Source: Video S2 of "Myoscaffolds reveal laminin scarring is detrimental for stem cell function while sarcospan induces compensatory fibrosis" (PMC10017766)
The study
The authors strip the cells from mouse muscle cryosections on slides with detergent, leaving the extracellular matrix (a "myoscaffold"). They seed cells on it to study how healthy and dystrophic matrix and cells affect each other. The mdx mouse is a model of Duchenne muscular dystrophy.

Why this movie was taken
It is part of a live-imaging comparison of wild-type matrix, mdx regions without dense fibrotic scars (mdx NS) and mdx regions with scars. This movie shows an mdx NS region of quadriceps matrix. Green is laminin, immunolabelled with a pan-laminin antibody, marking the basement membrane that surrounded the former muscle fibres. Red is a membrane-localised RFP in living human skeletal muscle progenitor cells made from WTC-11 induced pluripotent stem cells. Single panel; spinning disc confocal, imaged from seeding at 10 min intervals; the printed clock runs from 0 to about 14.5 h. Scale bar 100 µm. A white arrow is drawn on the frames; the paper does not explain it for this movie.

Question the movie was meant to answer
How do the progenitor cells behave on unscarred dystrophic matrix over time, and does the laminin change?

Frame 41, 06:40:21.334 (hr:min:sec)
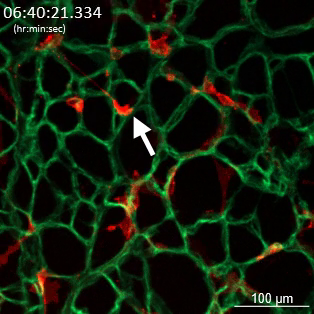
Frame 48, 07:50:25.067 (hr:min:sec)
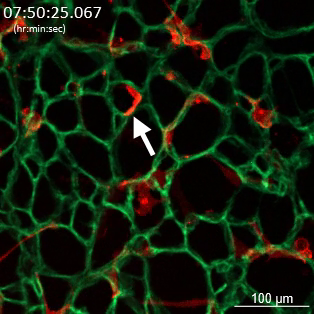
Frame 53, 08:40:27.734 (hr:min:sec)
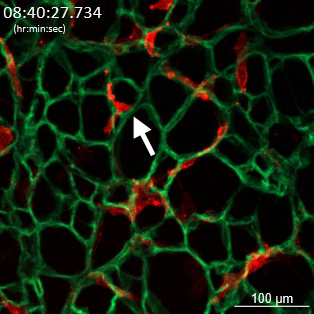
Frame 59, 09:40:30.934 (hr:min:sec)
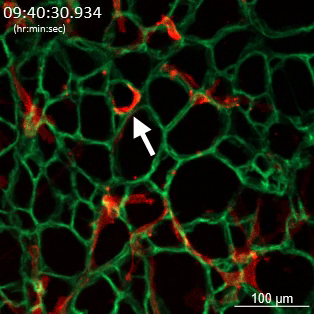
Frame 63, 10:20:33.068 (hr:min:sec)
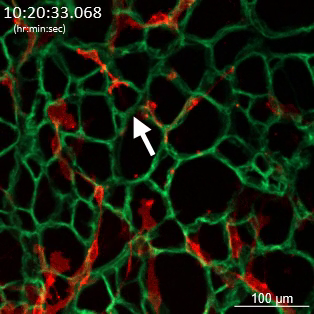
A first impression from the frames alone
One progenitor circles a single laminin sleeve for hours, reverses after a failed side branch, then escapes through a junction. Seen: the cell occupies successive positions round the inner wall from 6:40 to about 10:00 as a crescent. At 8:40-8:50 it has a process outside the sleeve, at 9:00 it is wholly inside again, and by 10:20 it is leaving at the upper-left junction. Inference: the direction change is deduced from shortest paths between 10-min samples. A closed curved track may stabilise front-rear polarity, with the rear cutting chords while the front follows the wall, and junctions may act as decision points that reset polarity. This makes former fibre size a possible control on whether a progenitor is held or disperses.

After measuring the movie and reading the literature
Muscle progenitor laps one sleeve, reverses, leaves
One human muscle progenitor ran about three laps one way round the empty sleeve of a former muscle fibre, stalled while it had a long arm outside the sleeve, ran nearly two laps back, and then left near the place where it had come in.

The tests that the wider claim needs, faster imaging, a polarity marker and many sleeves, cannot be run on these files, and one test I could run came out partly against it. What follows rests on one cell in one sleeve.

The observation holds. The sleeve is 35 µm across inside its wall and the field does not drift. One connected red body is in the sleeve throughout. Following its centre, I find 13 clockwise steps, 3.2 laps, then seven counter-clockwise steps, 1.8 laps; shuffled positions almost never give so few reversals (P = 0.00015). Direction rests on the shorter path between 10-min frames. The longer path would need about 83 µm per interval, above the paper's speed scale. One step, of 162 degrees, remains nearly ambiguous.

At the reversal, frames 53-54, the steps shrink and an arm reaches 36 then 49 µm outside; at frame 55 it is gone and the cell is moving back. That invites the idea that a long arm outside makes the cell lose its direction. But shorter processes of 15-19 µm at frames 46-47 caused no turn, and the cell set off clockwise at frames 42-43 with its entry tail still stretched outside. So outside processes are not sufficient, and a chance coincidence is at least as likely as a cause. Exit, from frame 61, is on the side where the cell came in.

The claims on shape and size are weak. More membrane lies across the lumen behind the centre in 13 of 17 frames, but the shape measure is inconsistent. Only this sleeve exceeds a full turn in this movie, and the other mdx movie has three, from 25 to 66 µm, none above its shuffled control, so whether sleeve size holds a cell cannot be judged. I found no full turn in the WT or scarred movie, but few sleeves there held cells (9 and 3).

The paper already reports circling, cites this movie for it, and prints lap counts in Supplementary Fig. 1f-g. Readable counts stop at three, so a five-lap cell would stand out, if it was counted as I do. I found no mention of reversal or exit. The nearest outside paper, PMC4886529, shows runs, rests and reversals of single cells on printed rings.

Verdict: a solid single example of a known kind of behaviour, on native matrix and a much tighter ring. The switch idea is a modest lead: score turns against arm length in many sleeves at 1-min intervals.

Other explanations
1. Spontaneous reversal, the outside arm being coincidence: about 50%. For: one mid-run event, and shorter processes without a turn; reversals occur on lanes without obstacles. 2. Aliasing, the cell moving about 270 degrees the other way per interval: about 4%. Against: it needs about 83 µm per 10 min, above the 64.8 µm maximum of the paper's speed scale (Fig. 1d); run starts and ends have small steps. One step (-162) is itself uncertain. 3. Back-and-forth rocking rather than laps: about 5%. Against: 13 then 7 same-sign steps; rocking within 10 min on top of net laps cannot be excluded. 4. Cells replacing each other: about 3%. Against: one connected body in every frame. 5. Contact with another cell causing the turn: about 5%. No bright neighbour at the sleeve in frames 52-55; out-of-focus cells cannot be excluded.

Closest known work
PMC10017766 (source; passages, Fig. 1 and Supplementary Fig. 1 opened): same circling, counted; no direction, reversal or exit reported in what I read. PMC4886529 (opened in passages; the nearest outside paper): single MDA-MB-436 cells on fibronectin rings of 50 µm radius run clockwise or counter-clockwise (run persistence 13.6 h, 30 µm/h), rest (6.5 h), and reverse at a barrier by losing polarity. Same: runs, stall, reversal on a closed track. Different: printed flat ring, other cell type, slower, no side exits; a large radius was chosen to avoid curved cells and spanning of the centre. PMC11062138 (review, opened in passages): lasting rear protrusions favour reversal on lanes. PMC10942803 (abstract only): C2C12 ring chirality; one cell here says nothing about handedness. Searches on muscle cells in ghost fibres or decellularised muscle gave no nearer case. Left as new: one example of run, stall, reversal and exit in a native, roughly 17 µm radius sleeve.

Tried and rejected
Sleeve size and residence: automatic search of 31, 14, 51 and 34-41 sleeves (main, WT, MOESM4, MOESM5). With steps up to 170 degrees allowed the target scores 1138 degrees in 13 steps, and the best elsewhere is 450; with a 150-degree limit it scored 698 against its shuffled 99th percentile of 616. No other sleeve reaches 360 degrees in this movie; three do in MOESM4 (66, 31, 25 µm), none above its own null. The 66 µm one is circling by eye, the 31 µm one unclear; the 25 µm one was not viewed. The best WT case (222 degrees) is a cell passing through. No relation to diameter can be drawn. The search is blind where several cells share a sleeve. MOESM5 was first de-duplicated imperfectly (121 frames), then resampled to 88 with the same outcome, though some repeats may remain. 'Rear cuts chords, front follows wall': more red inside the lumen behind the centroid in 13 of 17 frames (19.7 v 14.2), but profile skew changes sign frame to frame, and at frame 46 a process crosses the lumen and the wall: weak. Outside processes as a sufficient cause of turning: came out against.

